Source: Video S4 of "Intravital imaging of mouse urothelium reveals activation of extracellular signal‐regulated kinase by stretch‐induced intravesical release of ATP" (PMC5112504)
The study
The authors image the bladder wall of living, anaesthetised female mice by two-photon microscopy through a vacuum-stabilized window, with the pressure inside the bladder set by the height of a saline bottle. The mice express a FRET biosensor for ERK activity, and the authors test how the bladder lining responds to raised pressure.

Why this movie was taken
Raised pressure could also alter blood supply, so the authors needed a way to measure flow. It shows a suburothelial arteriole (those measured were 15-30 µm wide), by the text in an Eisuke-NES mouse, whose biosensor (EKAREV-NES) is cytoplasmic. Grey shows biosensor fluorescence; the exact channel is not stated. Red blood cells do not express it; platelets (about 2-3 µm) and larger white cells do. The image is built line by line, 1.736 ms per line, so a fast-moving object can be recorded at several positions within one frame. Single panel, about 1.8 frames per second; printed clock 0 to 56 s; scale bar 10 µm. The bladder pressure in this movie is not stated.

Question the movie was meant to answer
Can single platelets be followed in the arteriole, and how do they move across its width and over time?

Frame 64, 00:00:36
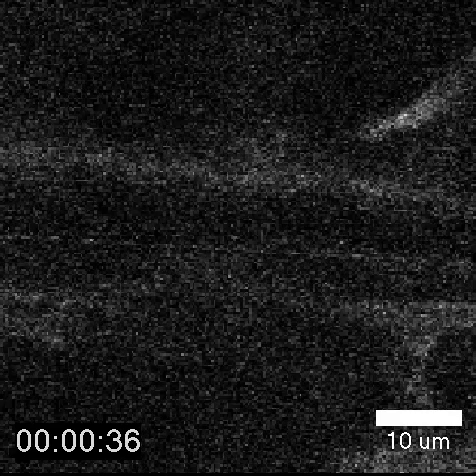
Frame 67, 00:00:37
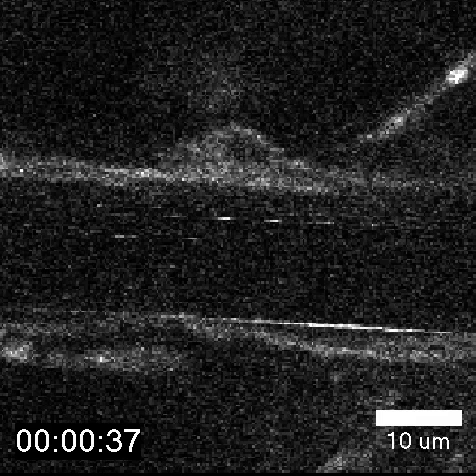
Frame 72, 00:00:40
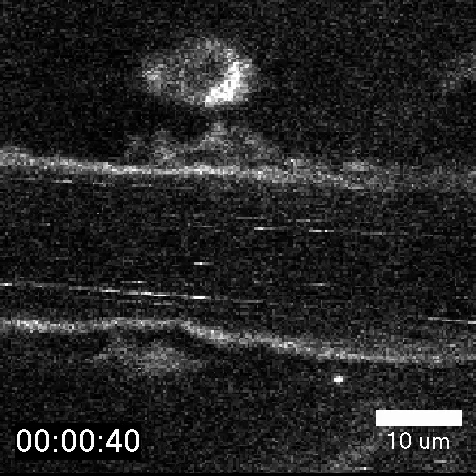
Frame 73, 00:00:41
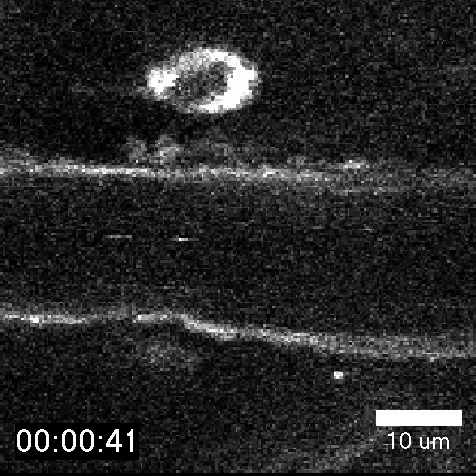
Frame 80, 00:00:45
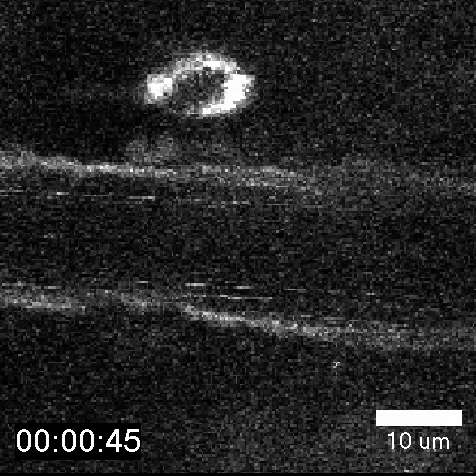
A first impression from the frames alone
Off-axis sections offer a second test of a blunted flow profile. Seen: at 37 and 56 s the section is narrow, yet mid-lumen marks still step about 5 and 6 µm (about 3 and 3.4 mm/s). Inference: a 13 µm chord of an 18 µm circular tube lies about 6 µm off axis, so a parabola would allow only about half the axial speed, near 2.1 mm/s if the axis runs at about 4. This supports blunting from the depth direction, independently of rows 2-3 µm from the walls in normal scans. Against it: at 36 s faint marks stepped only 4 µm and at 47 s one stepped 3 µm, as a parabola would predict. The lumen may be elliptical, motion could narrow it in-scan, and the thick optical section could catch cells nearer the axis.

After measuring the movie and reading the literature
Narrow arteriole views mix motion with depth
When this one mouse bladder arteriole briefly looks narrower, the tissue has often moved during the scan and mid-vessel platelets are slower on average, so these frames cannot show whether flow is unusually flat across the vessel.

If the imaging plane slides off the axis of an arteriole, the walls come closer together, and a parabolic flow should look slower at mid-lumen. The first reader saw narrow views with quick platelets and took this as support for a flattened profile. That needs the true depth, lumen shape, optical thickness and cardiac phase of each view. None can be measured here, so profile shape in depth stays undecided.

I first recovered the true scan lines, because each speed depends on counting them. A search for platelets stepping steadily from line to line found 628 tracks with the flow and 31 in the impossible direction. Normal frames show the expected gradient, 3.4 mm/s at the centre and about 2 near the walls, in line with Figure 4D.

The narrow views are real in the pixels, 13-17 µm between wall ridges against 19. The quoted steps exist, 3.4 mm/s in frame 66 and 3.1 in frame 100, but they are the faster members. Centre speed is below the normal mean in 8 of 9 narrow frames with tracks. The ratio is 0.74 for six cited frames and 0.79 for nine. These frames form three runs, all slower than their neighbours; treated as runs, the interval is 0.65-0.93 and p is 0.02. Over all frames, width and speed do not correlate.

Width is also a poor guide to depth. In frames 11 and 17 tissue above the vessel stays put while everything below jumps up 14-15 lines within the same scan. The vessel looks 3.6 µm narrower, and adding back the shift restores it. In 18 normal frames the same measure never exceeds 1.6 µm. Among the seven cited frames it does so in four: 64, 65, 83 and 99. It does not in 66, 84 and 100, and 66 and 100 are the reader's fast frames, so motion does not dispose of them. Each rests on one centre streak, and speed changes by tens of percent within single streaks.

With corrected chords a parabola predicts 0.79 and a quartic tube 0.95; with raw chords 0.63 and 0.85. The observed 0.74 suits a corrected parabola, but raw chords suit an exponent near 3. A strongly flattened tube is disfavoured; mild blunting is not.

The source passages I read do not discuss this. Blunted profiles are measured directly in PMC9191662, and motion-distorted frames are a known problem (PMC3543396). What remains is a caution from one vessel: lumen width in a single slow scan is not a depth gauge.

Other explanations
(a) Blunted flow seen in the depth direction (the reader's reading): about 20%. For: frames 66, 82 and 100; raw chords fit an exponent near 3. Against: frames 65, 83 and 84 are slow; motion inflates the depth offset in 4 of 7 cited frames; a corrected quartic (0.95) lies outside the intervals.

(b) Pulsatile or slow time variation alone: about 20% as sole cause of the slowing. For: 29 of 81 long streaks change speed significantly within one streak, e.g. 2.55 to 3.18 mm/s in 9 lines; normal frame means span 2.65-4.43 mm/s; circular-shift p only 0.02, 3 runs. The lumen takes about one mouse heartbeat to scan (inference). Heart-rate fit not reliable: 10.7 Hz, R2 0.15 against a 95% shuffle level of 0.11 that ignores within-frame correlation. Against: 3 of 3 runs are slower than their neighbours.

(c) Thick optical section catching cells nearer the axis: untested; would make narrow frames look fast and mimic blunting.

(d) Elliptical lumen: untested.

(e) Tracking noise: small (leftward control).

(f) Brief true constriction: excluded for frames 11 and 17, where outside tissue compresses equally; not separately tested in 66, 84 and 100.

(a) and (b) may act together with the best reading, so the figures do not sum to 100%.

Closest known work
Nearest: PMC9191662 (opened, passages), kilohertz two-photon imaging in mouse cortex. Radial profiles of red cells blunter than a parabola, more so in smaller vessels; pulsatility at cardiac harmonics; brain motion creating false velocity fluctuation. Same issues, measured directly. Differs: brain, red cells, no off-axis chord test. Left as new: only the caution, in one vessel, that apparent lumen width in one slow scan is not a depth gauge.
PMC5112504 (source, opened): same movie and method; centre faster than periphery; no depth test or motion check found.
PMC4059650 (opened, passages): third-harmonic line scans; centre 1.5-3 times faster than periphery. Same lateral gradient, no depth test.
PMC3543396 (opened, passages): motion-distorted and out-of-focus two-photon frames as a known problem. Same artefact class; no vessel-width or flow analysis seen.
PMC3788741 (opened, passages): simulated arteriole, approximately parabolic away from a thrombus.
Tangelder 1986, cited by the source: not opened, lead only.

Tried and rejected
Two wrong pixel grids (208 lines by simple sampling; 320 lines) were rejected because adjacent lines duplicated or blended; a 209-line bilinear model fitted best. Chord width against a depth marker (upper cell v upper-right process brightness) was inconclusive: narrow frames lie at both sides and, for frames 11 and 17, in the middle. Width-speed rank correlation over all frames: none. Heart-rate fit: not reliable. My first account treated motion as general in the cited frames; the null in 18 normal frames limits it to 4 of 7. My frame-level p of 0.001 assumed independent frames; the circular-shift value is 0.02. Video S1 for lumen roundness: vessels visible at a 100 µm-bar scale, no flow tracks; not pursued.

